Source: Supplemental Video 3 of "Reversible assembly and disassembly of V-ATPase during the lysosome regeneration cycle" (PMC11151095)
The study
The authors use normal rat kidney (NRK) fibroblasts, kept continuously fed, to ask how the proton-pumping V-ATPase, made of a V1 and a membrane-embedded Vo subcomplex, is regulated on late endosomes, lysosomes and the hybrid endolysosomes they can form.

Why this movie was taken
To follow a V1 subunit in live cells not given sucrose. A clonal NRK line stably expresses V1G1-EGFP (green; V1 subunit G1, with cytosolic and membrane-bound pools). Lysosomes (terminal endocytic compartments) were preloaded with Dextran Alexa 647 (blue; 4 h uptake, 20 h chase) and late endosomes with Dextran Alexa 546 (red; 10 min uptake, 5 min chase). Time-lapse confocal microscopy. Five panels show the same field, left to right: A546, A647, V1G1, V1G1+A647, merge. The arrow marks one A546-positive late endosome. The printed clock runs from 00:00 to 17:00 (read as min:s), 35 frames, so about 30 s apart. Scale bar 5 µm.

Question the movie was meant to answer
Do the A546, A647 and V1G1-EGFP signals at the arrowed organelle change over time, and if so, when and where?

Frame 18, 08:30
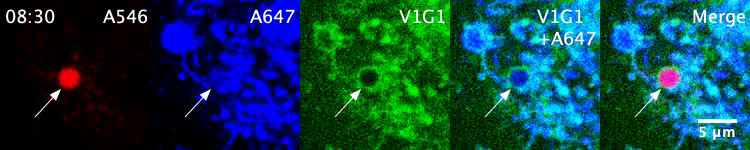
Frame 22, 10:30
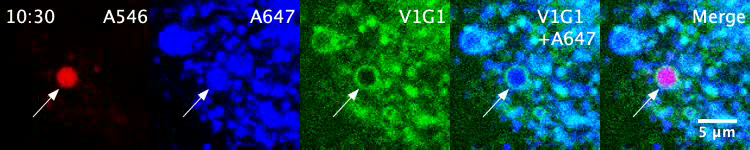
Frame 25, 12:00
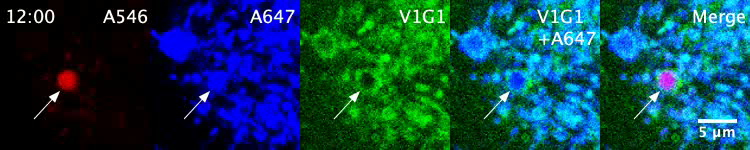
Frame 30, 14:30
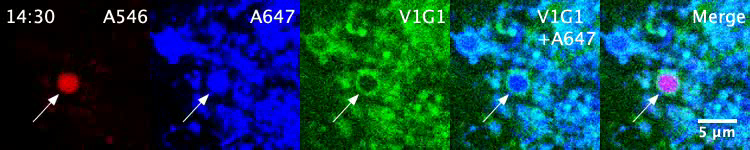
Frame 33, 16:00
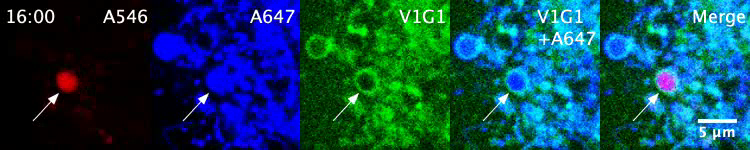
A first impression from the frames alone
The new endolysosome may bud off lysosome-like extensions within minutes of the large content delivery. Seen: after the 10:00 step, A647-filled arms appear continuous with the arrowed body at 10:30-11:30, at 11:00-11:30 partly enclosing a dark notch. At 12:00 the same side has a line of small A647 bodies. At 12:30-13:00 a lobe abuts the organelle, and at 13:30-14:00 small bodies stand apart across a clear gap. The organelle barely changes size. Known from other work: lysosomes re-form from endolysosomes by tubulation. Inference: rapid removal of membrane and fluid could offset the incoming material and keep the size constant. The alternative is that these are incoming or passing lysosomes that only docked; saturated A647 hides any pore or neck. The bodies show no visible A546, which argues for the alternative unless A546 is below display or excluded from buds.

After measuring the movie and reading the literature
Apparent lysosome bud covers an older neighbouring spot
In the one event filmed, a lysosome-filled lobe touches and then parts from a freshly fused digestive organelle, but the lobe covers a faint dyed spot that can be followed beside the organelle from the first frame, so budding is not shown, though the film cannot rule it out.

Does a late endosome that has just taken in a lysosome's contents shed new lysosomes within minutes? The first reader saw dye-filled arms, a lobe and then separate bodies on its west side. Everything here rests on one organelle and one lobe.

What cannot be tested comes first. The lysosomal dye is near saturation, frames are 30 seconds apart and there is no membrane marker, so continuity between organelle and lobe is unknown. A test of direction did not settle it: sequences that look like arrival, and ones that look like departure, both occur all around the organelle. Departures were somewhat more frequent after the step (12 of 195 sector-frames against 8 of 270), which goes against my reading.

The shapes are real. After the dye step between frames 20 and 21, dye bridges the west side at frames 23 to 27 and a gap follows at 28 and 29. Three separate panels show the lobe.

One stated fact was wrong. The lobe does carry weak late-endosome dye, aligned with the lysosomal dye at r=0.62-0.83 in six frames, where shifted controls reach at most 0.22. Alone, this would favour budding. But a faint spot of that dye was on the same side from frame 1. It keeps its contrast in 30 of 30 frames to frame 30, forward and backward tracks agree in all 30, and none of 48 control tracks does the same. That it is one object throughout remains an inference.

Contact followed by a gap also happened before the step, at frames 1-4 and 13-14. Constant size is uninformative: a lysosome of 0.5 to 1 micrometre changes the diameter by less than half a pixel.

The best reading, about 60%, is that neighbouring lysosomes docked or overlapped and moved on, one of them meeting or covering the small body already there. Budding stays at about 25%, because lobe and spot do end further out and a bud could have covered the old spot. Lysosomal dye at the spot rose from 95 to 223 and V1G1 from 90 to 168. Whether the small body itself became an endolysosome is untested; simple overlap looks the same.

The paper's Fig. 5 and Fig. S5, its text passages and the reviewer file do not mention these bodies. The process is not new: earlier work in NRK cells reports tubular buds after fusion, many retracting, some breaking off, and separation elsewhere takes seconds. The other three movies cannot test it. Raw, unsaturated stacks at one-second intervals would.

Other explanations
1. Budding from the arrowed organelle: about 25%. For: known biology in NRK cells (PMC5026700); contact then outward separation; weak A546 in the lobe, as a mixed bud would have; the outward excess above. Against: the A546 spot predates the step in an unbroken track; similar releases occurred before. A bud could still have come out and covered the old spot. Constant size supports neither side: a 0.5-1.0 um lysosome changes the 19.7 px diameter by 0.05-0.36 px.
2. Kiss-and-run between lobe and organelle at f23-27: about 10%. For: contact over about 2 min. Against: A647 saturation leaves no measurable transfer.
3. Compression or focus artefact: about 5% for the lobe (seen in three separate panels); necks and arms at f22-24 are at the limit of colour compression.

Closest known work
PMC5026700 (passages opened) is nearest: NRK cells, overlapping authors' method. After endosome-lysosome fusion, tubular budding profiles containing dextran and cresyl violet were often seen; tubules often retracted, some broke off. It also notes several lysosomes often very close to endolysosomes. The proposed process is thus reported, with a luminal enzyme reporter and no V1G1. Left as new: only the individual history of this spot and lobe.
PMC9531306 (passages opened): counts reformation events in fed MCF-7 cells; budding and separation occur within several seconds, faster than these frames.
PMC5345728 (passages opened): worm study describing nascent lysosomes budding with a bridge.
PMC8186482 (passages opened): tethering and pore formation in HeLa cells.
PMC8610251 (passages opened): lysosome fusion, kiss-and-run and fission.
Bright et al. 2005 is cited by these but was not opened.

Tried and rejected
Arrival direction: inward-looking sequences occur in all directions before and after the step (12/270 and 7/195), so the f21-23 example is not diagnostic; outward ones rose (8/270 to 12/195), against my reading. Contact rate: west (120-180) 0.15 before and 0.33 after, but north rose more (0.10 to 0.60); west releases 2 before, 1 after. Export read from A546: integrated signal falls from about 80,000-85,000 (f18-21) to 63,000-72,000 (f23-35), but the north spot also fades (160 to 37), so bleaching, focus and loss are not separable. Random positions: a joint A647 and V1G1 rise this large in 0.0003 of 53,892 overlapping windows; not used as a p-value because place and time were chosen afterwards. After f30 the spot fades (R 22 at f31, 11 at f34) and is not claimed; the automatic peak search there, and at f29, fell on the parent's halo.

